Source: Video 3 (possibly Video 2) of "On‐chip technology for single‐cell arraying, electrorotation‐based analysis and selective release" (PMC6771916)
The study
The authors build a microfluidic chip with two rows of metal-coated pillar electrodes. Each group of four electrodes forms a cage for one suspended cell. They alternate a trapping signal (100 kHz) with a rotating electric field, and film cells at different field frequencies to study their dielectric properties.

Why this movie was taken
It shows cells in neighbouring cages during a frequency sweep (about 10 kHz to 10 MHz in 25 logarithmic steps). The cells are probably human immortalized T lymphocytes, judged from their size; no label confirms this. For T lymphocytes the flow was stopped once they were in the array. Label-free, unstained microscope image; the large dark discs are electrodes, probably the 80 µm design. The printed label gives the field frequency; the clock appears to read minutes:seconds:hundredths, about 2 min in all. Scale bar 50 µm.

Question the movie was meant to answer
How does each caged cell behave, in position and movement, as the field frequency is changed?

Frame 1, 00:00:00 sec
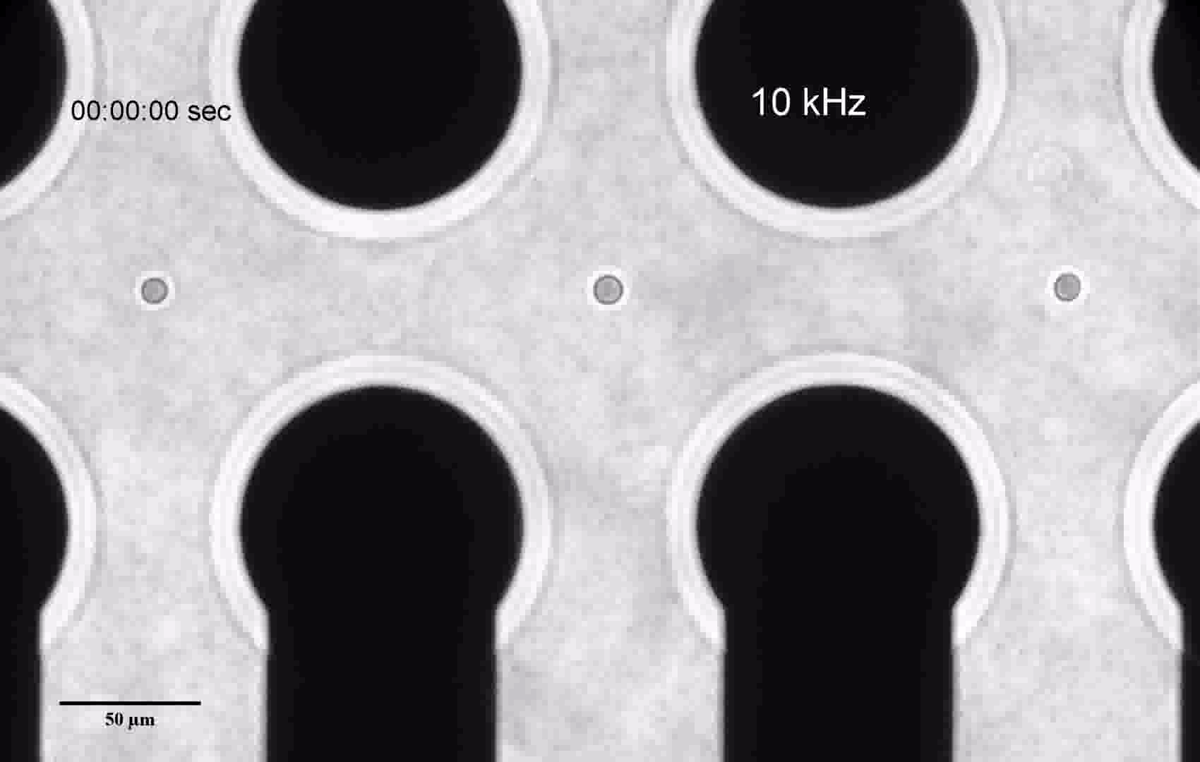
Each caged cell acts as a tiny electrical circuit: its lipid plasma membrane is a thin insulator that stores charge, wrapped around a conductive, ion-rich cytoplasm. At the 100 kHz trapping signal, the membrane should still largely screen the interior. The cell then polarizes less than its medium and is pushed to the field minimum in the middle of its four electrodes (negative dielectrophoresis).

In the rotating field, membrane charging lags behind the field, and this lag produces a torque. In other mammalian cells, rotation runs against the field while membrane charging dominates, and can reverse at higher frequencies, where current reaches the cytoplasm; where it reverses depends on how conductive the medium is. The sweep therefore probes membrane capacitance, which rises with surface folds and microvilli, and then cytoplasmic conductivity.

At 10 kHz, the start of the sweep, three cells sit singly in neighbouring cages, clear of the electrodes. Along the row they are within about 1 µm of their cage centres, but all lie some 2–3.5 µm off the midline on the same side, toward the upper electrode row, so the trap is either shallow or slightly offset. Each is round and about 10–11 µm across, a plausible size for a suspended T lymphocyte, although identity is unconfirmed. Their smooth, continuous outlines show no blebbing or obvious swelling, but do not prove the membranes intact. One still frame cannot show whether they are rotating.

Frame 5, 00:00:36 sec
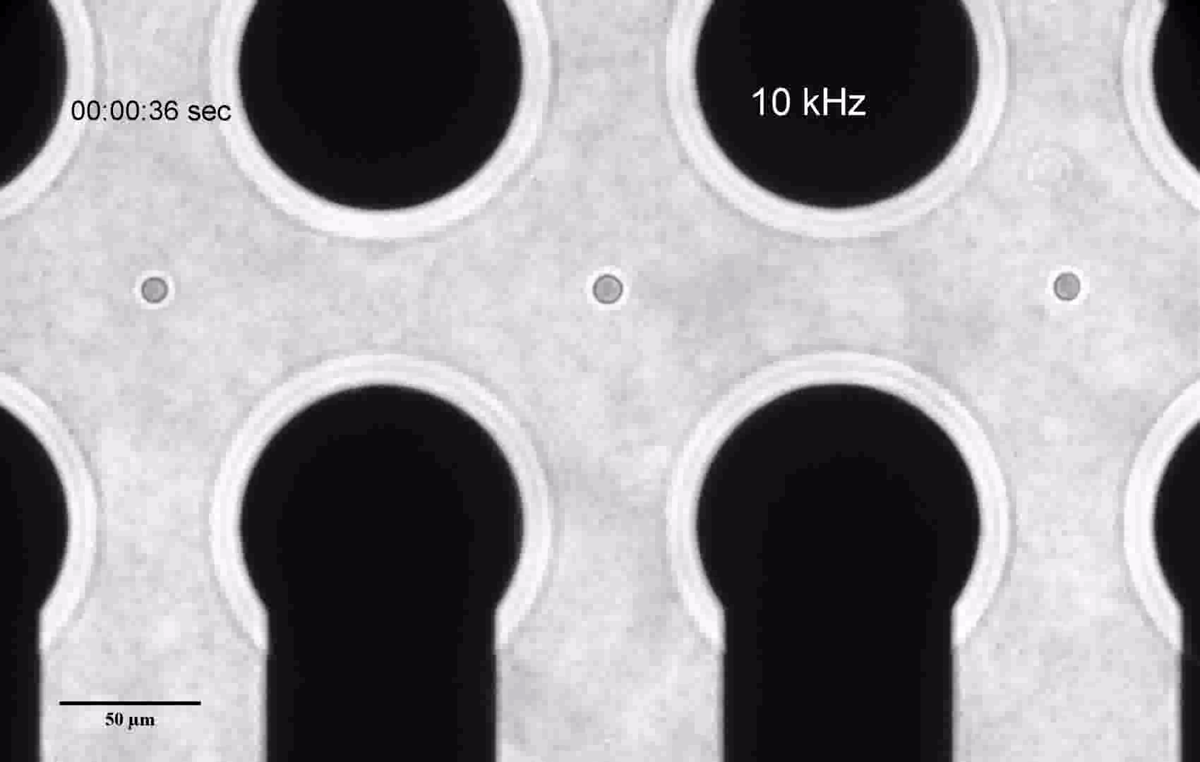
The three cells did not visibly change. Each stays round, the same size and in place in its cage while the field remains at 10 kHz. If the last field of the clock counts sixtieths of a second, only about 0.6 s has passed, far too short for a living cell to swell or reshape noticeably.

Each cell moves less than about 0.2 µm relative to the electrodes, which argues against residual flow faster than a fraction of a micrometre per second. It says little about how firmly they are held: a free cell this size would diffuse only about 0.2 µm in that time.

No turning is detectable either. Torque should be below its peak at 10 kHz, where the membrane has time to charge almost fully in each cycle, but it need not be zero: granular HeLa cells in a companion recording on this chip turn at roughly 30° per second at 10 kHz. At that rate these nearly featureless cells would have turned less than 20° here without showing it, so this interval is a baseline for position and shape rather than proof of zero rotation.

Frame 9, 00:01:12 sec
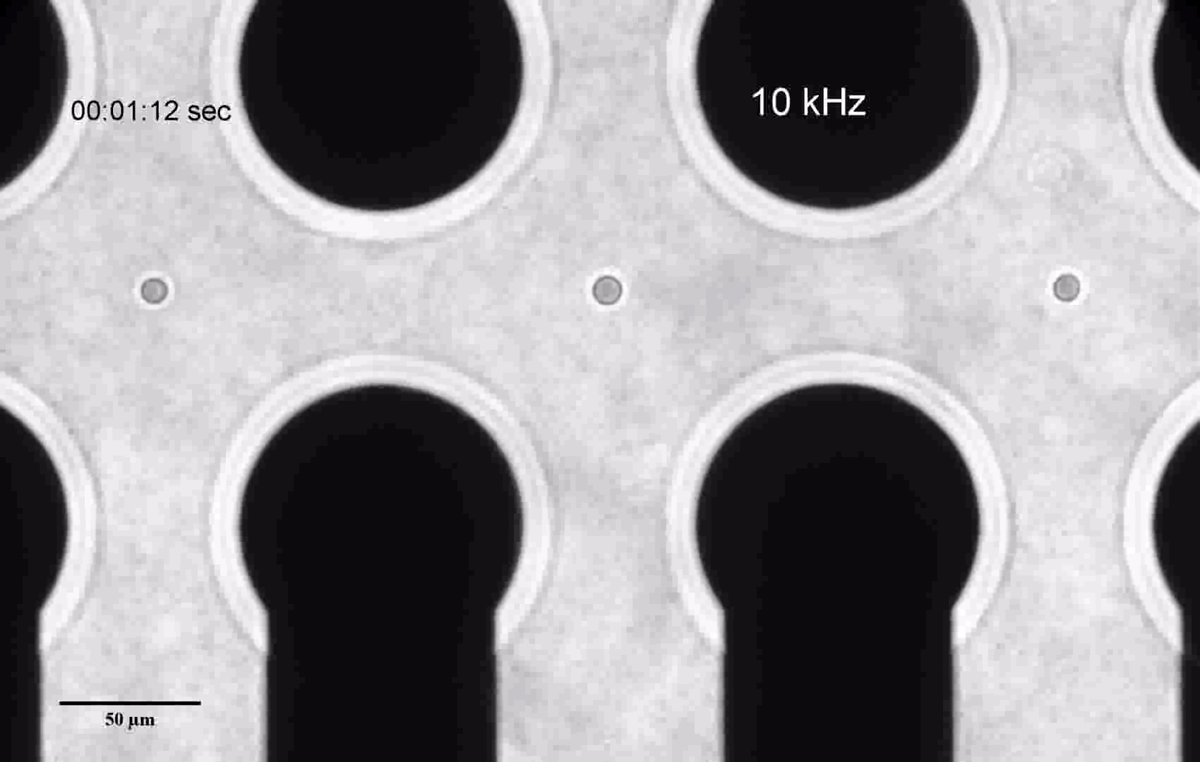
The three cells still show no change at 10 kHz: each remains round, the same size and in place in its cage. Any apparent shift is under a micrometre, common to all three and shared with the fixed electrodes, so it is frame movement rather than cell travel. None migrates toward an electrode, which extends the evidence for stopped flow, but undirected diffusion over this time would still be too small to resolve, so the strength of the trap remains untested.

No turning is detectable, though the cells' smooth outlines could hide slow rotation. This is compatible with membranes that charge nearly in step with the field and so generate less torque than at higher frequency, without proving it.

The clock's evenly stepped readings carry over at 60, so its last field is probably sixtieths of a second. This interval then lasts about 0.6 s, again too brief for noticeable swelling or reshaping.

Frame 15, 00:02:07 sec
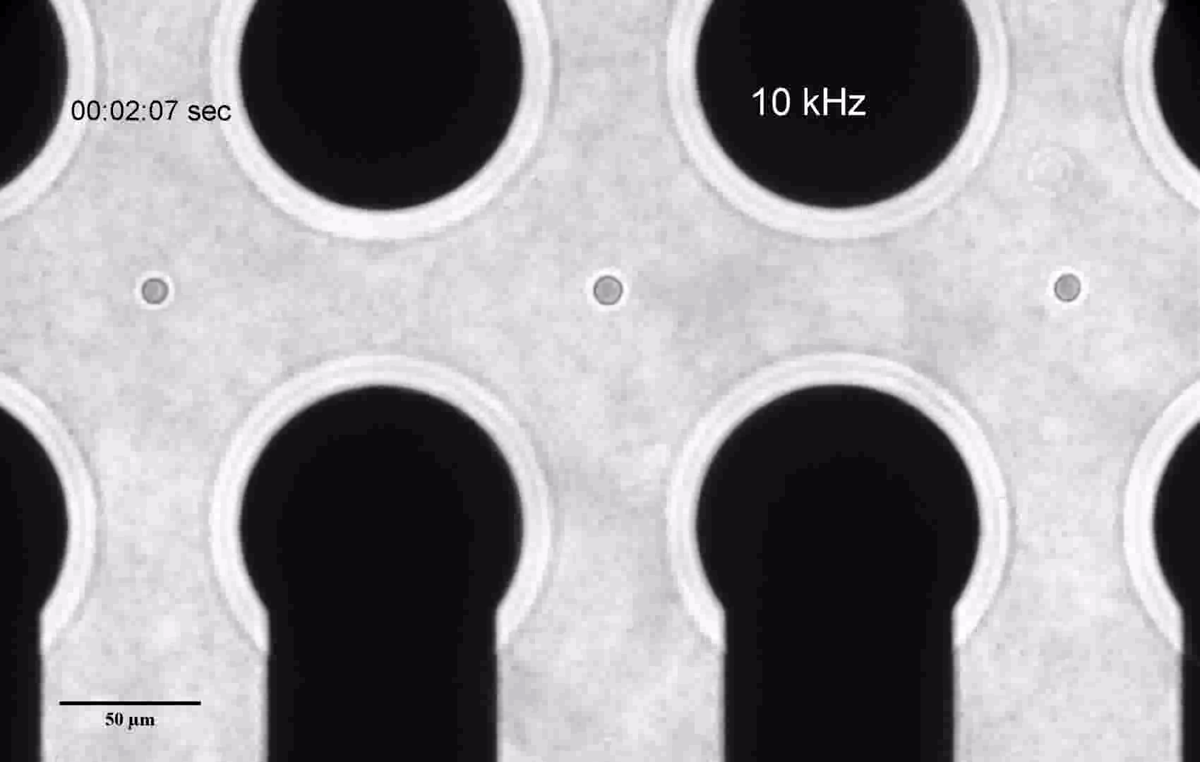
The three cells show no visible change in shape, size or position within their cages at 10 kHz. Any sub-micrometre offset is again shared with the electrodes.

Their unchanged focus adds a clue about vertical forces. A free lymphocyte-sized cell typically settles at a few micrometres per second, so over the roughly 2 s filmed so far it could have sunk several micrometres. Either the cells already rest on the chamber floor, or electrical forces hold them above it; this top view cannot separate the two, nor reliably exclude a small descent.

Still no cell shows detectable turning, which is compatible with membrane charging that nearly keeps pace with the field, but these featureless cells could hide slow rotation. The clock again carries over at 60, supporting sixtieths of a second and an interval of about 0.9 s.

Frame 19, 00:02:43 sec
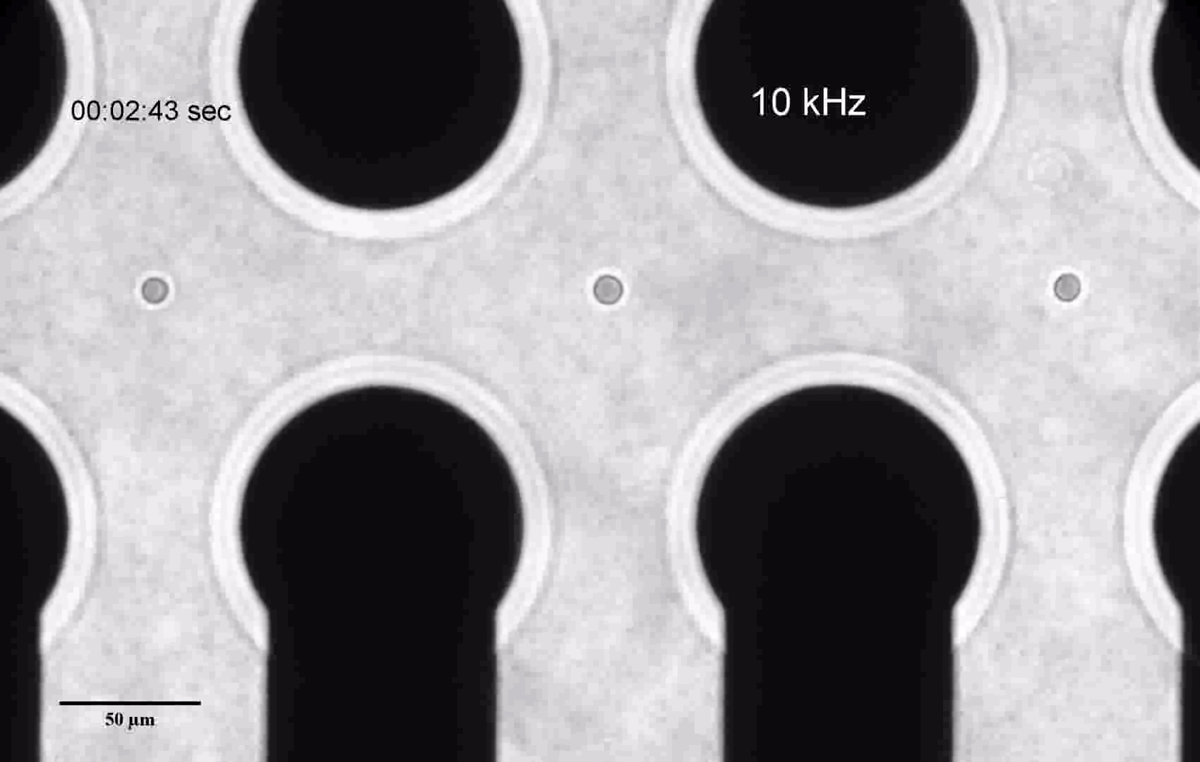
The three cells did not visibly change over another roughly 0.6 s at 10 kHz: each stays round, the same size and in place in its cage, and any tiny offset is shared with the electrodes. The sustained stillness across about 2.7 s, to within about 0.2 µm, further supports stopped flow. It still does not measure trap strength, because free diffusion would move a cell this size only about half a micrometre in that time, and slow drift, sinking or turning could go unseen.

No rotation is detectable, which remains compatible with membrane charging that almost keeps pace with the field. In a watery medium, thermal motion would turn a free cell this large by only about 5° over these seconds. Steady turning later in the sweep would thus need an applied torque, most likely from lagging membrane polarization, though residual fluid motion would have to be excluded.

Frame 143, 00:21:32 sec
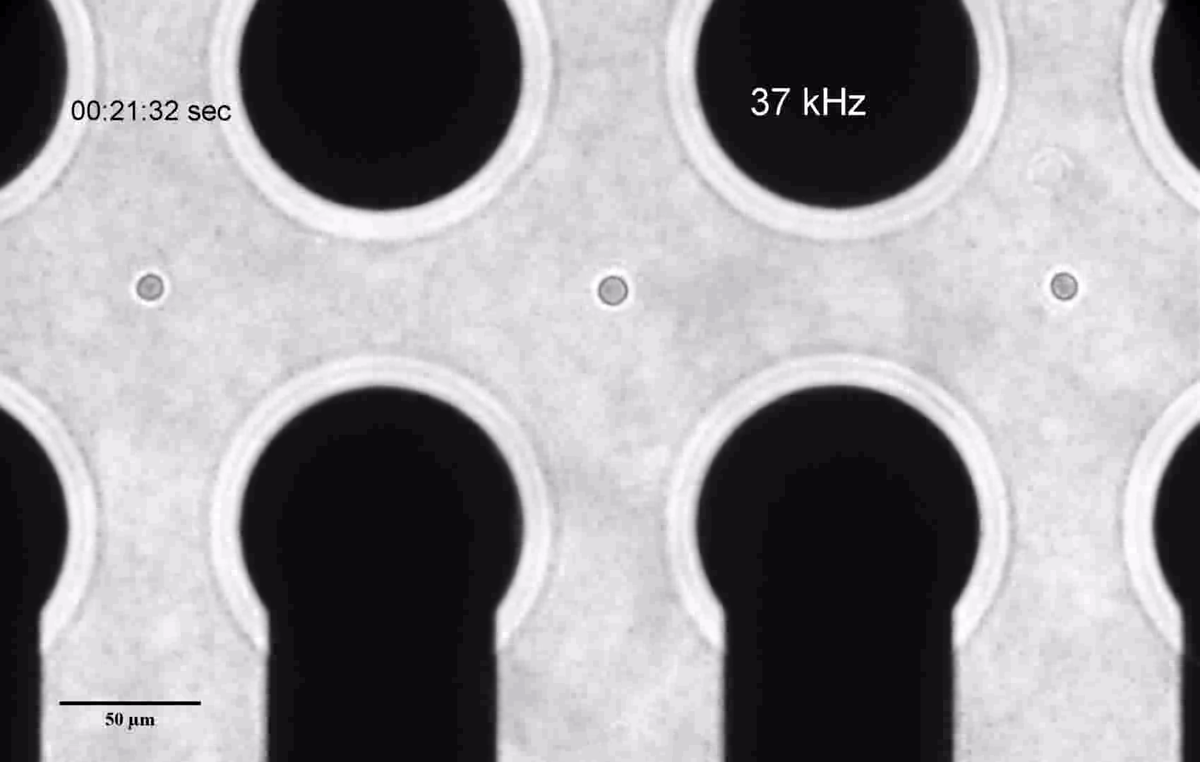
The caged cells are moved in quick steps as the field rises from 10 to 37 kHz: they jump at each change of frequency and then stay within a micrometre for the roughly 5 s spent at that frequency. At 22 kHz all three jump about 2 µm toward the upper electrode row, away from the midline, and at 24 kHz they jump back by about 1–2.5 µm. Along the row, at 15 and again at 37 kHz, the middle cell steps toward its right neighbour while the left cell, and at 37 kHz also the right one, step the other way.

Each jump is complete within about 0.3 s by the clock, up to several micrometres per second, far too fast for diffusion and too unequal along the row for uniform flow alone. Either a brief force moves the cells, probably the trapping signal applied between frequencies, or filming was interrupted there; the running clock does not say which. Their net shifts, 1–2 µm, therefore do not describe a slow Brownian drift. No cell is captured by an electrode.

Their focus also holds, although an unsupported lymphocyte could have sunk tens of micrometres, which favours support by the floor or by electrical forces; levitation of caged cells by such signals is known from another electrorotation chip (PMC6752768). At 24–37 kHz, membrane charging should lag the field more than at 10 kHz, but no consistent turning is detectable, and neither size nor outline suggests swelling or blebbing.

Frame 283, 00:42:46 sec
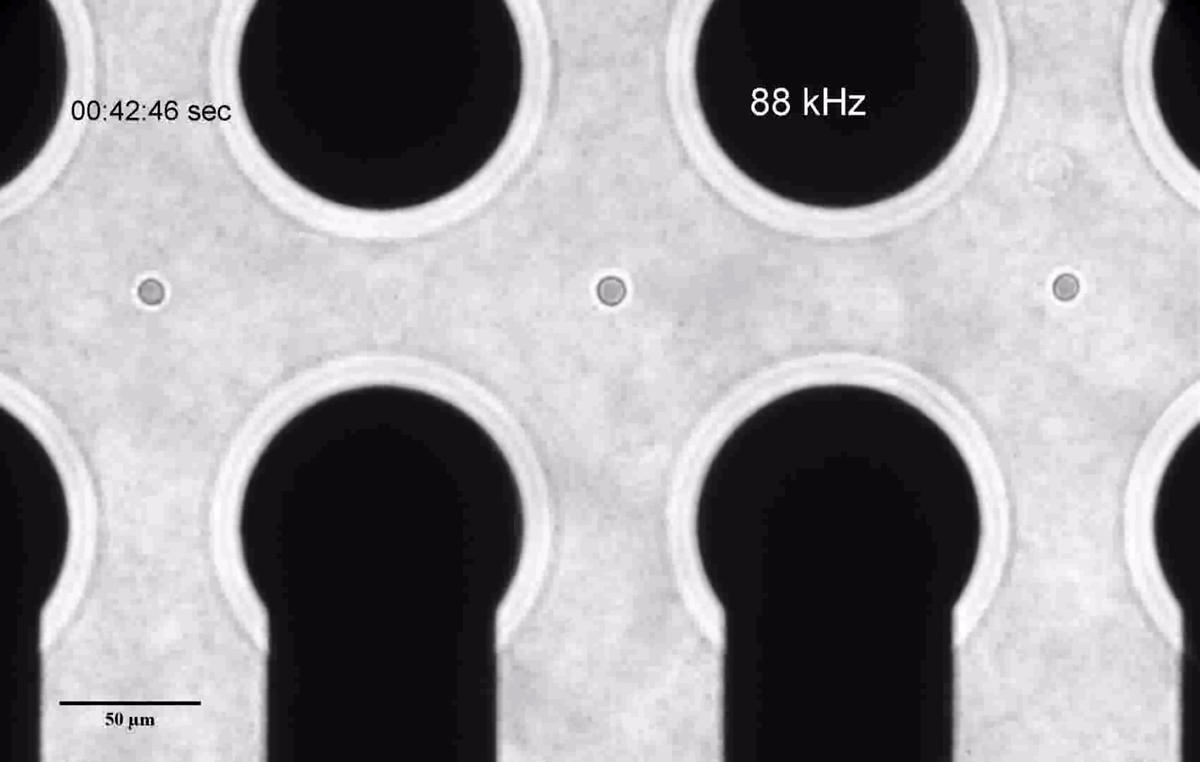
The caged cells keep shifting in steps as the field rises from 37 to 88 kHz over about 21 s, jumping when the frequency changes and barely moving in between. At 77 kHz all three jump about 1.2 µm toward the upper electrode row, away from the midline, and at 88 kHz they jump 0.7–1.4 µm back toward it. The left cell ends about 1.8 µm nearer the lower row, while its neighbours' net shifts are under 1 µm.

The shared timing and direction of these jumps fit a brief force or flow pulse better than diffusion, probably the trapping signal between frequencies, although cuts in the filming could hide a slower move. Because they go both away from and toward the midline, they do not simply show centring.

At 88 kHz, close to the 100 kHz trapping frequency, the membrane should still screen much of the cytoplasm, so both fields should push cells from the electrodes. Membrane charging should now lag further, increasing counter-field torque, although its peak depends on medium conductivity. The faint shading inside the cells gives only a weak hint of turning. Their unchanged focus, size and outline give no sign of sinking, swelling or blebbing.

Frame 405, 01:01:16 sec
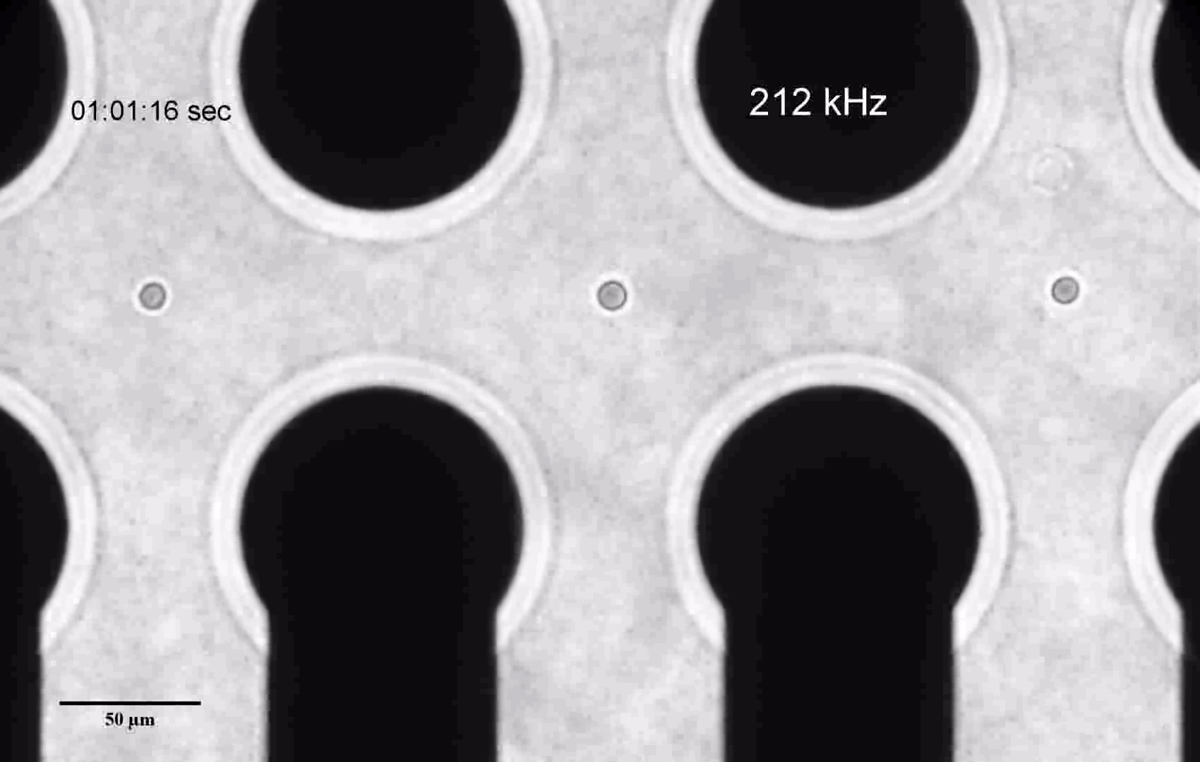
The three cells probably turn as the field rises from 88 to 212 kHz: the faint shading inside them rotates at roughly 50° per second, about one turn in 7 s. The left and right cells turn clockwise as viewed, and the middle cell anticlockwise. No single cell shows it clearly, but all three keep these senses at 116, 137 and 212 kHz, and shared image movement could not turn neighbours opposite ways. Neighbouring cages share two electrodes, so their rotating fields probably run in opposite senses. This speed and place in the sweep fit a torque from membrane charging that lags appreciably; the field's own direction is not shown, so co-field and counter-field turning cannot be told apart.

Their positions also jump with each frequency. At 137 kHz all three leap 1.3–3 µm away from the midline, and at 212 kHz they return by 0.9–2.4 µm, ending about 1–1.5 µm closer to it than at 88 kHz. The left and middle cells lie within about 1 µm of the midline, while the right cell is about 2.5 µm off. A restoring force from negative dielectrophoresis could explain the returns but not the outward leaps, so a shared fluid or field pulse is as plausible.

In poorly conducting medium, monocyte-like cells begin to be attracted to electrodes near 150 kHz (PMC7345647), but none is pulled there now. The cells' unchanged size and outline show no swelling or blebbing.

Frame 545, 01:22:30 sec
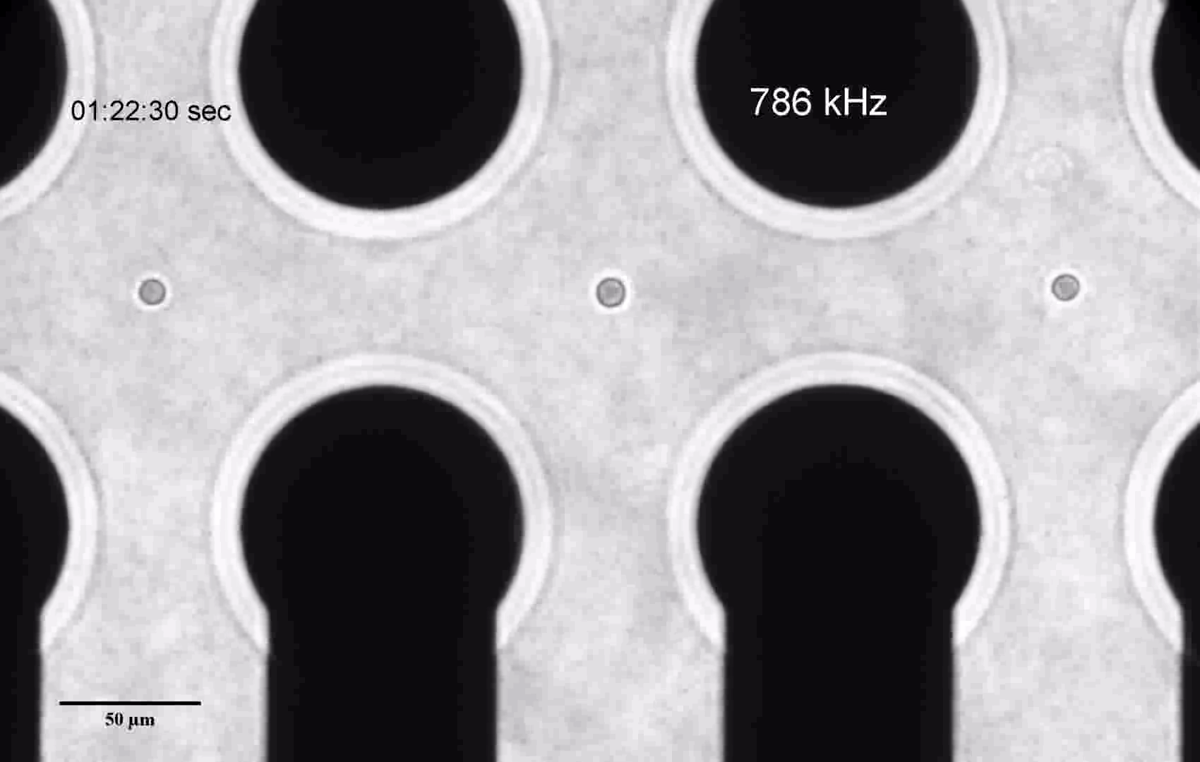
The three cells continue to turn, as far as their faint internal shading shows, while the field climbs from 212 to 508 kHz: again about 50° per second, left and right cells clockwise as viewed and the middle cell anticlockwise. The signal emerges from all three cells together rather than from any single view, so the speed is approximate. HeLa and M17 cells in a companion recording on this chip turn clearly over the same range. Membrane charging probably still drives the torque here.

The cells stay caged but keep stepping at frequency changes. At 265 kHz all jump 1–2.5 µm toward the upper electrode row, at 328 kHz they come 0.5–1 µm back, and at 786 kHz all shift about 0.4 µm outward again, while the middle cell also moves about 1 µm toward its left neighbour. They end 0.5–1 µm farther from the midline than at 212 kHz. Moves completed within about 0.3 s and shared by all three are not diffusion; a brief trapping or flow pulse between frequencies is likelier.

Across this range, the membrane's insulating effect should fade as current crosses it capacitively and reaches the cytoplasm, and in poorly conducting media electrodes then attract cells. None is captured, perhaps because the medium is more conductive than that, the rotating field is nearly uniform near the cage centre, or the trapping signal restores them. Steady size and outlines show no swelling or blebbing.

